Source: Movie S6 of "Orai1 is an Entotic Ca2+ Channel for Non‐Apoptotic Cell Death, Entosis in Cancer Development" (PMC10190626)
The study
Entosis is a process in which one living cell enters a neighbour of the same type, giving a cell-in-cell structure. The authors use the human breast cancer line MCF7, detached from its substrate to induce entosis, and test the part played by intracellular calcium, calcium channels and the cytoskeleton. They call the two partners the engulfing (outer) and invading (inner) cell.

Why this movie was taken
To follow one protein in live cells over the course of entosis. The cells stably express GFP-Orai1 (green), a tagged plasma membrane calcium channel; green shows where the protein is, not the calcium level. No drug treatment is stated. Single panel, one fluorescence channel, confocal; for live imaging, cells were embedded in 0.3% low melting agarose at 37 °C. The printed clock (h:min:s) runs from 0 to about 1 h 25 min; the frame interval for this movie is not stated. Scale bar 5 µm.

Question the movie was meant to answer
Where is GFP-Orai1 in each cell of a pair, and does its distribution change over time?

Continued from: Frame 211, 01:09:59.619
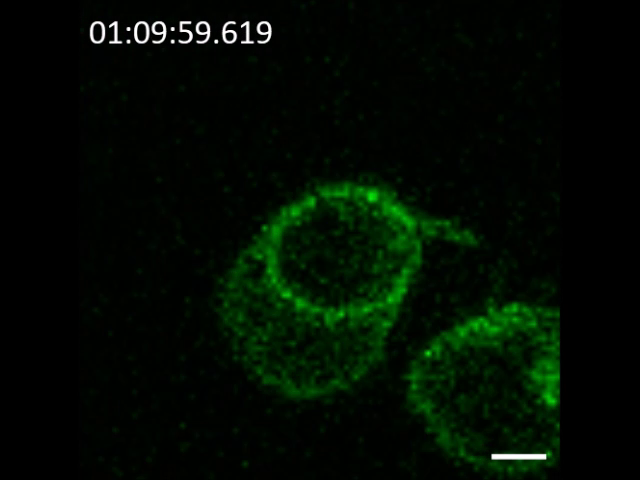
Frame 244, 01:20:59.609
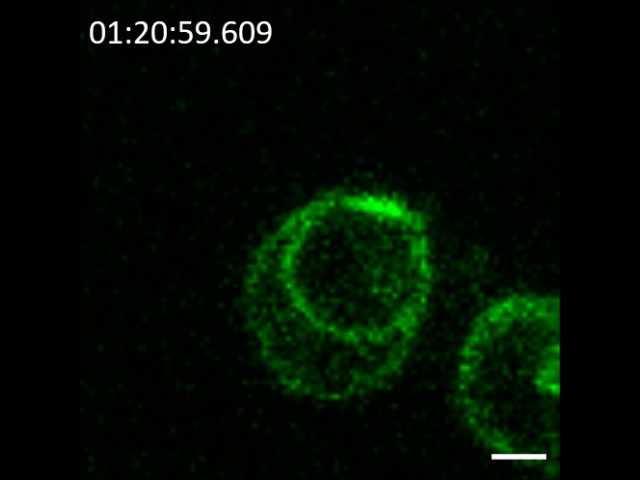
The invader goes deeper until about 74 minutes, then largely holds while the engulfing margin spreads around it. Cytoplasm ahead of the front thins from about 8 to just over 6 µm by 74 and stays near 6–7 µm. On the side away from the third cell, the engulfing margin climbs the invader's flank as a second contour, clear by 79 minutes and nearly reaching the rear by 81. The gradual change favours real entry, though tilt could contribute and closure at the rear is not resolved.

GFP-Orai1 builds up at the invader's rear in two steps. The rear rim is about one and a half times as bright as the contact at the front by 71 minutes and stays near that ratio to 80, with a band about 4–5 µm long by 77. It then jumps at 81 to about two and a half times, as a dense arc 5–6 µm long. The front and the engulfing cell's free rim stay level, so this is not general brightening. In entosis generally, rear actomyosin drives entry (PMC4091095), so channels here could supply calcium to myosin; folded membrane or the overlapping engulfing lip could also add brightness. The first step overlaps the advance, while the second comes after the front has stopped.

The invader's projection withdraws or leaves focus by 73 minutes, and the third cell drifts away, so the rear arc forms without its contact.

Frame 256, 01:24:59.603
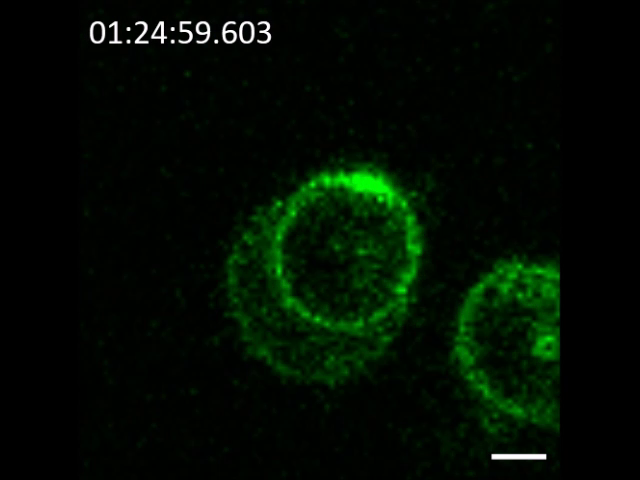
The invader remains partly exposed at the movie's end, with GFP-Orai1 still concentrated at its rear. The dense arc persists for all four minutes and grows from about 5 to 7 µm long, thickening as the rear rounds into a smooth dome, while the contact at the front stays level. This endurance sets it apart from the brief cap at 33 minutes and favours a retained pool. Cortical actomyosin might hold the channel there and use calcium entering locally, but neither myosin nor calcium is visible, and folded membrane remains possible.

The engulfing margin does not complete closure. It now meets the invader's flank about 3 µm short of the rear, so the near-closure at 81 minutes was temporary or partly due to the slice. Cytoplasm ahead of the front stays at about 6 µm and the engulfing rim blurs, so further entry is not established. A faint thread, roughly 6 µm long, extends from the rear at 84 minutes and is gone by 85, probably a filopodium or tether.

Over the movie, GFP-Orai1 enrichment thus moves from the entry-site margins to the invader's rear, though not steadily.

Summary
In entosis generally, cadherin junctions hold two cells together while the invader's actomyosin, strongest at its rear, drives it inward (PMC4091095). Orai1 admits calcium when STIM1 reports depleted stores, so its position could set where calcium reaches myosin.

Here, the invader began with a small lobe indenting its partner and made little lasting progress for about 48 minutes, although tilt and focus changes hid parts of the contact. During this time GFP-Orai1 was concentrated mainly beside the entry site. It condensed to a spot by 21 minutes and became a band and patches as bleb-like protrusions came and went at 23–29 minutes. By 37–42 minutes, part of this pool appeared to belong to the engulfing cell's lip.

From 49 to 57 minutes the invader sank into a cup 6–7 µm deep, and the engulfing cell became a crescent. It slipped back at 59–66 minutes, then advanced again until about 74. GFP-Orai1 ringed the invader by 70 minutes and rose at its rear from 70–71 minutes, with a second, sharper rise at 81. The rear arc lasted until the end, at 85 minutes, with entry still incomplete.

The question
The movie answers this partly. GFP-Orai1 outlines both cells, and its distribution clearly changes: it is enriched beside the entry site early (0 and 21 minutes), at both the entry-site lip and the invader's rear at 33 minutes, and chiefly at the rear late (71–85 minutes). The 33-minute cap was brief, whereas the final arc endured. At the end the rear was about two and a half times as bright as the contact at the front. The front and the engulfing cell's free rim stayed level during this rise, which argues against general brightening.

Ownership is uncertain wherever membranes touch, because both cells carry the same tag. Without a membrane reference, folding or overlap cannot be separated from recruitment. One pair in one optical plane cannot establish a rule, and channel position does not show calcium entry.

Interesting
1. The invader starts dimmer than its partner but has the brighter rim from about 33 minutes, even at its exposed rear. It may deliver more channel to its surface, or concentrate membrane as it rounds up. Confidence is moderate, since focus also changed. Mixing differently tagged Orai1 cells with a membrane dye, imaged in 3D, would test this.

2. Bleb-like lobes beside the neck collapse within about a minute, leaving bright GFP-Orai1 patches; the third cell's lobes at 25–27, 33–35 and 41–43 minutes also had bright membrane beneath them. Retraction may fold membrane, or channel may stay with the old cortex. In other blebbing cells, STIM–Orai1 calcium entry supports bleb expansion and ezrin binds Orai1 to stop that entry during retraction (PMC7817837), so a link to cortex is plausible. Blebbing is likely, channel retention uncertain. Co-imaging membrane, actin and myosin, with mild ROCK inhibition, would distinguish them.

3. Entry is stop-and-go, with a partial reversal. The first advance at 49–57 minutes came before any lasting rear arc; the second, at 67–74 minutes, overlapped the first rise at the rear, and the strongest rise, at 81, brought no clear further advance. Rear enrichment may therefore accompany or sustain entry rather than start it. Confidence in this order is low to moderate, given the brief 33-minute cap and possible tilt. Volumetric imaging of many pairs with myosin and calcium reporters, plus acute Orai1 block at each stage, would test it.

